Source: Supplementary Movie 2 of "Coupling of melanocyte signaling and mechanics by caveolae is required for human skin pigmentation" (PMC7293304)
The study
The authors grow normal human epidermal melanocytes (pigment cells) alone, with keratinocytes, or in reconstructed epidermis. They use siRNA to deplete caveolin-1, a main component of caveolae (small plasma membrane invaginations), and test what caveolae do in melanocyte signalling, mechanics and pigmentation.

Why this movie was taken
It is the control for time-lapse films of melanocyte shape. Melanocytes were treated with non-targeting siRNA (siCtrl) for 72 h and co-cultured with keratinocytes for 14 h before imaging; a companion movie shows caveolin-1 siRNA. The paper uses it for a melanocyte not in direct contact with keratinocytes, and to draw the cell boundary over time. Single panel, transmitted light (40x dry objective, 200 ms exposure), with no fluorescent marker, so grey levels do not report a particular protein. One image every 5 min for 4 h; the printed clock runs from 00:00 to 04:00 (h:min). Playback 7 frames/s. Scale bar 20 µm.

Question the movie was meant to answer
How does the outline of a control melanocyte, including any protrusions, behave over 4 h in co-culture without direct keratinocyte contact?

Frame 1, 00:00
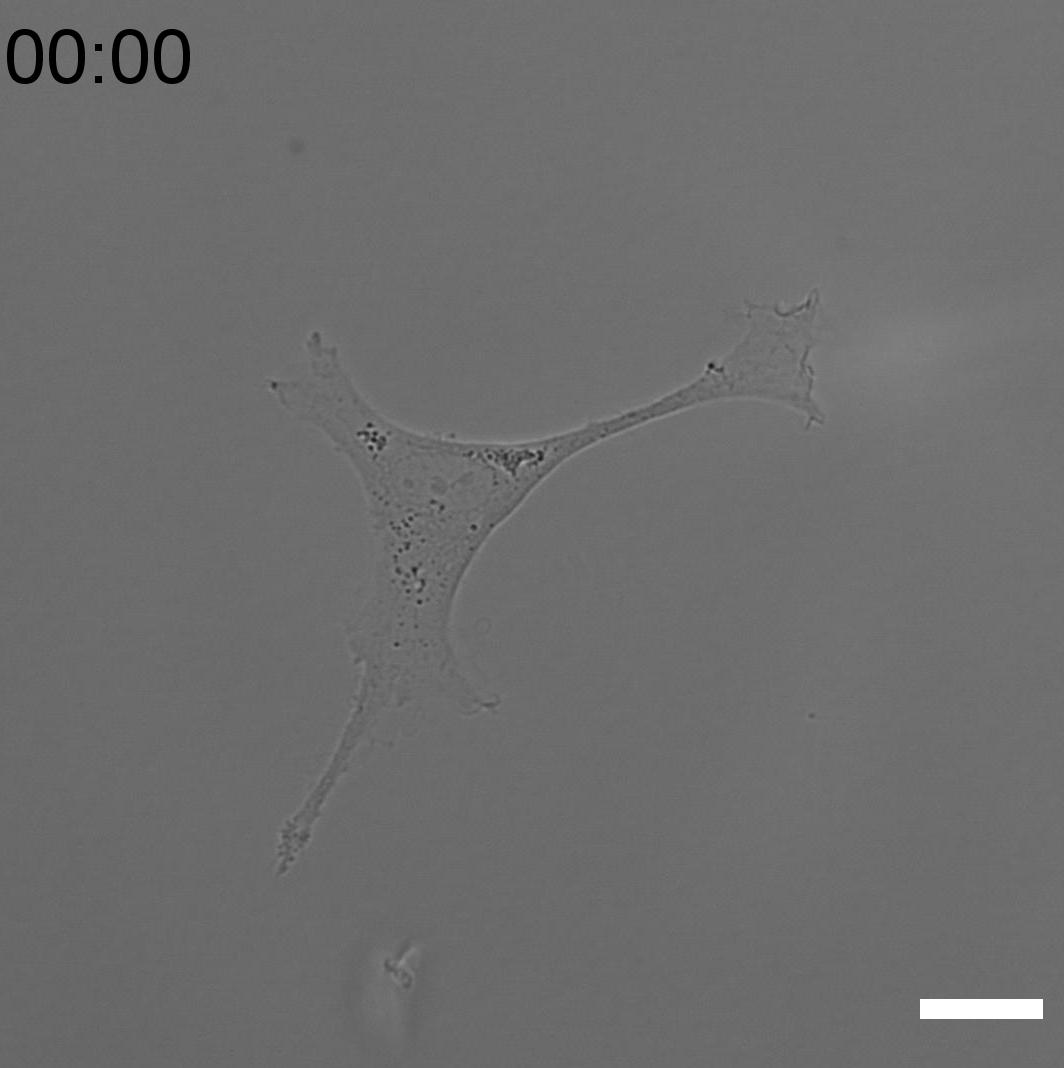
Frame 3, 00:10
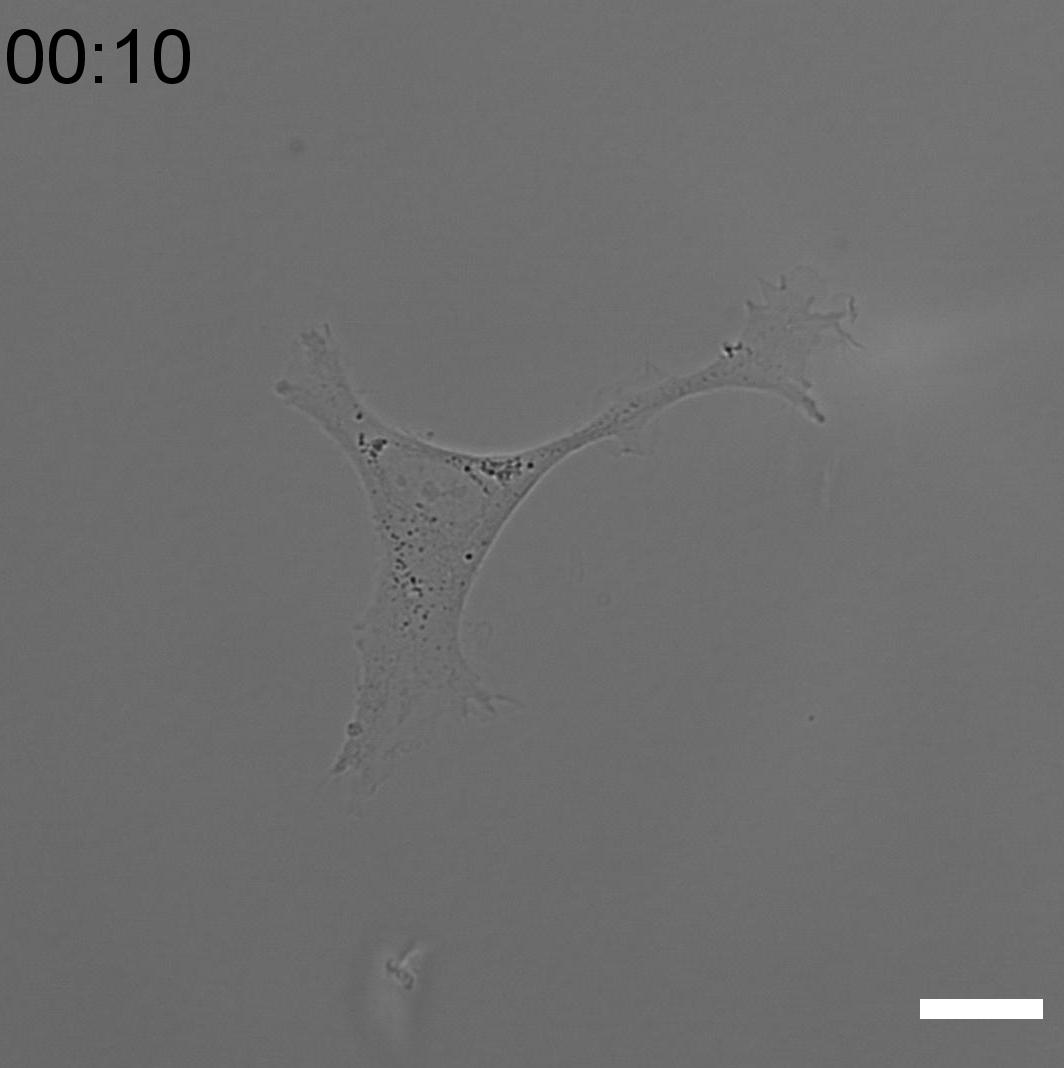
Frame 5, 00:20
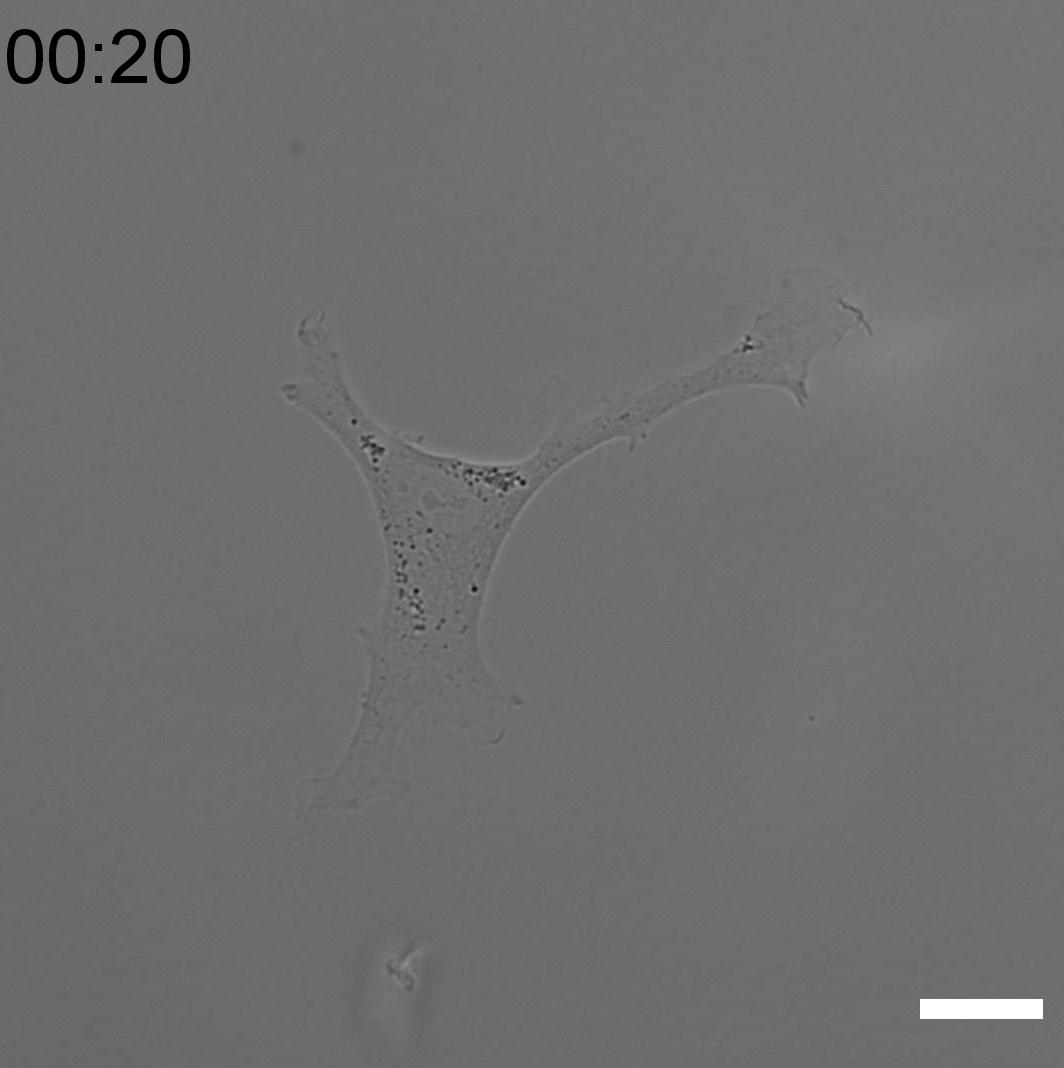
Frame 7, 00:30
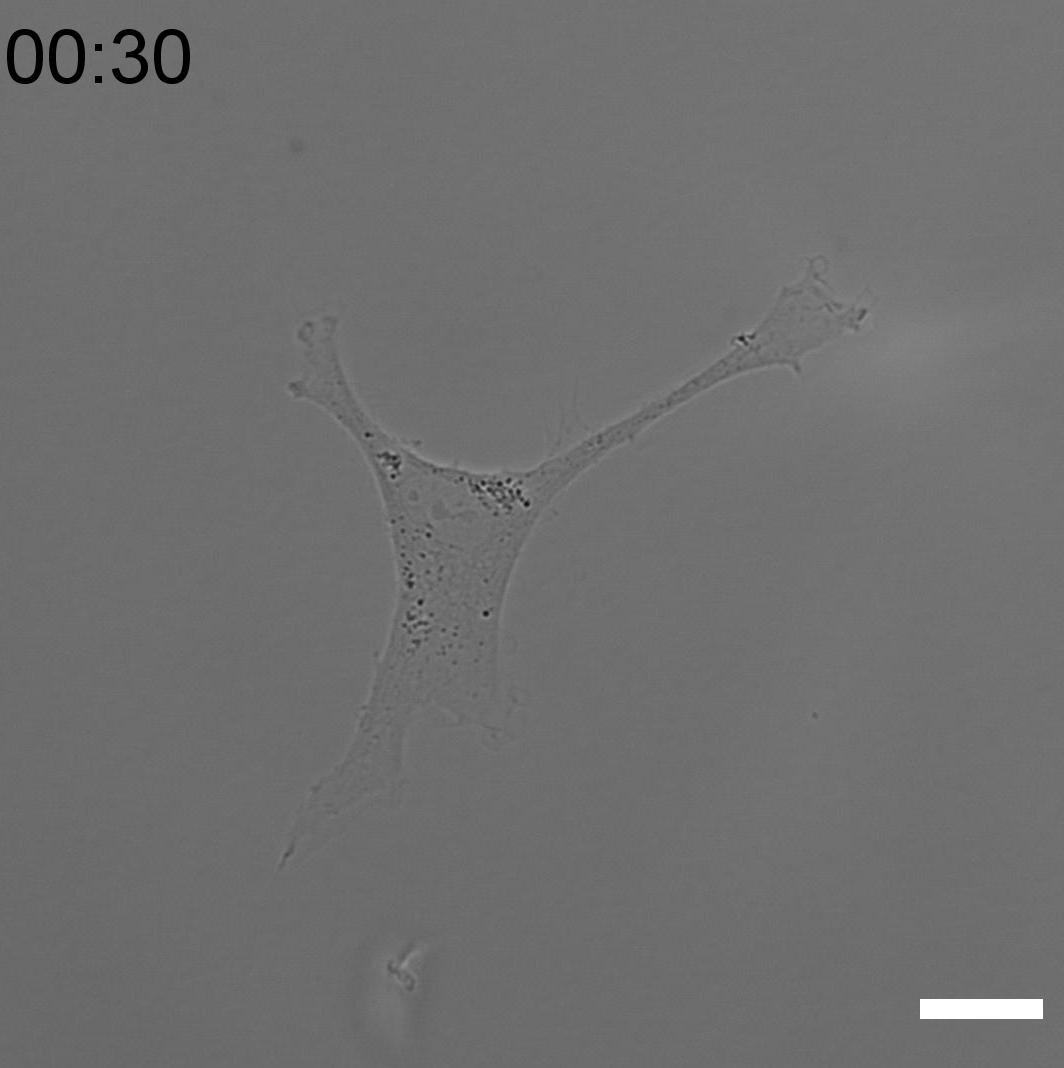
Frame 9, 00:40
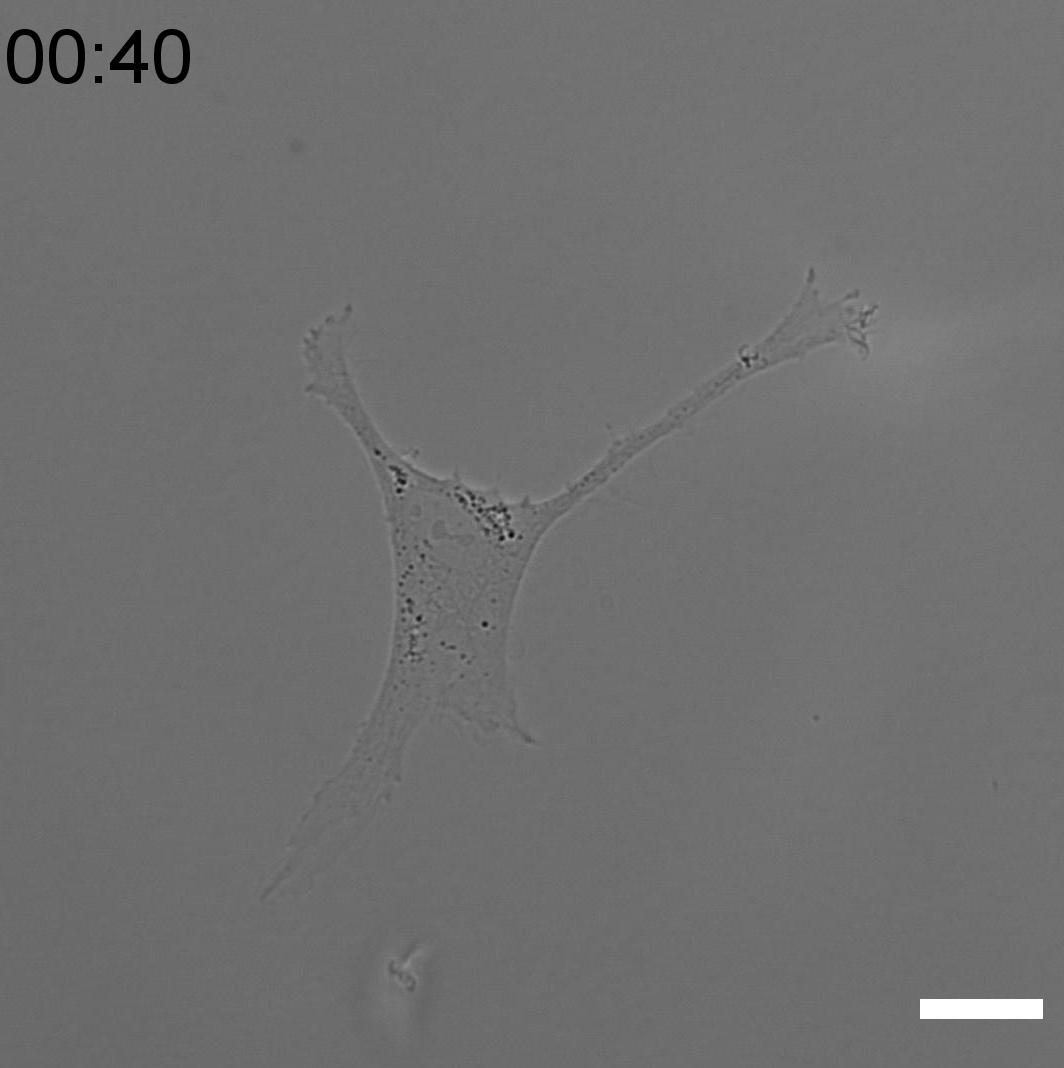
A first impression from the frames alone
The long arm slims and widens repeatedly, roughly once an hour. Seen: the shaft is relatively wide near 00:20, 00:55-01:25, 02:10-02:20 and 03:15-03:35, and slim near 00:30-00:40, 01:35-02:00 and 02:35-02:55, while the tip largely holds. It narrows somewhat by 03:45 and is wide again by 04:00. Inference: the arm may alternate between a contractile state and a spreading state through slow feedback among tension, adhesion and actin assembly, instead of changing at random. The background does not mention cycling. Only three or four cycles in one arm are available, the first is weak and the last is irregular, so periodicity is unproven.

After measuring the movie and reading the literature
Pigment cell arm widens four times, rhythm unproven
One arm of one human pigment cell fattened and thinned four times in four hours, 55-75 minutes apart, as thin membrane sheets spread from its edges; four events cannot settle whether this is a rhythm or chance, and the force behind it was not tested.

The tests that would settle this cannot be run here: there is no actin or myosin marker, no inhibitor, no longer film, and no second control cell whose arm could be measured. What follows concerns one arm of one cell.

That arm did widen and slim four times in four hours. Its shaft was widest near 00:15, 01:15, 02:15 and 03:30 and slimmest near 00:35, 01:50 and 02:45, over a range of 6.2 to 15.8 µm. All three segmentation thresholds show the same four peaks within a few frames, and drift or changing background does not explain them. Random 3 µm errors in the hand-placed landmark preserve all four peaks in 62-89% of trials.

Whether this is a rhythm remains open, and the tests disagree. Autocorrelation at about an hour is weak and not significant (p 0.17-0.65), and the same test would detect a dominant rhythm in at least 90% of such short series, though a weak one only about a fifth of the time. On the other side, noise series rarely give four peaks this evenly spaced (0.7-3.3%), and a post hoc spectral band was significant at two of three thresholds. These favourable tests rest on three intervals and were chosen after seeing the data. The cell's lower arm was not hourly, and the caveolin-1-depleted cell in Movie 3 had three smaller, unevenly spaced widenings. Movies 4 and 5 could not be measured.

All four widenings look like thin, ruffled sheets spreading from the arm. In three of four the two edges move very unequally; in the fourth both move out. The second is confounded by the arm swinging. This fits repeated sheet formation and collapse better than an arm that switches as one unit, but that actin drives it is inference.

Neuronal actin waves are the nearest published behaviour: they widen the neurite shaft one to three times an hour. One patch here drifts outward and a tip fan follows the third event, but shaft segments show no progressive outward delay. Simulated waves usually did show one, with a notable error rate, so waves are less likely but not excluded.

The paper says control protrusions extend and retract, and Fig. 3d overlays this cell's outlines; Supplementary Information page 6 adds static shape and migration speed. Neither measures shaft width over time. The result is a real, modest case of known edge dynamics with an unproven rhythm.

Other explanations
1. A slow edge or tension-adhesion-actin oscillator, the first reader's idea (about 18%, raised after the regularity test). For: even spacing, p 0.007-0.033 post hoc. Against: autocorrelation p 0.17-0.65, absent in the lower arm and in Movie 3; mechanism untested.
2. Neuron-like actin waves travelling base to tip (about 12%). For: published waves widen neurites at a similar or higher rate; by eye the upper patch of event 2 drifts outward 25-30 µm over about an hour and a tip fan follows event 3. Against: segments 5-25 µm out lag the reference by -5, 0, 0, -10 min (slope -0.3 min/µm). On synthetic waves the same analysis gave an outward slope in 90-94% of trials at 0.5-2.2 µm/min, but also in 21% of trials with no travel, and some travelling trials gave negative slopes; so this is evidence against, not exclusion. Beyond 25 µm lags were -15 or +60 min with weak correlation (0.28-0.40).
3. Passive thinning as the arm stretches (about 8%). Width against base-to-tip length r=-0.39, against tip speed -0.43, against base-to-granule length -0.21. Against: the wide state is thin new membrane.
4. Segmentation, focus or drift artefact (about 2%): three thresholds agree and the change is plain by eye.

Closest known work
Nearest: PMC4805541 (opened): neuronal actin waves, 1-2 per hour, 2-3 µm/min, transiently widen the neurite shaft. Same: recurrent shaft widening by lamellipodia-like sheets at a similar rate. Differs: neurons, actin label, clear base-to-tip travel. Left as new: only that 1 arm of 1 human melanocyte widened four times at 55-75 min spacing.
PMC5372798 (opened): inter-wave interval 27 ± 17 min on 2 µm and 91 ± 66 min on 6 µm stripes; notes fin-like waves in 3T3 cells on nanofibres.
PMC5741660 (opened): 2-3 waves per hour, on one or both sides of the shaft, 2-3 µm/min.
PMC13538037 (opened): soma-started oscillator in neurons, 2.6 waves per hour.
PMC7374753 (opened): ruffles resembling cyclic actin waves on cells on fibres, 6.58 µm/min.
PMC7380942, PMC8942371 (abstracts only): Rho/Rac protrusion-retraction cycles.
No melanocyte arm-width cycle turned up; these searches cover only open titles and abstracts.

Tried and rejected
Tip-anchored geodesic widths: distal fan mixed with shaft, tip lost in some frames. Outward travel by lagged correlation: not found within the shaft (positive control). Strictly alternating edges: side of event 2 depends on the reference frame. Drawn contours in Movies 4 and 5: unusable. Firm 'no rhythm': rejected, because the peak-spacing test goes the other way and power is low for a weak rhythm.

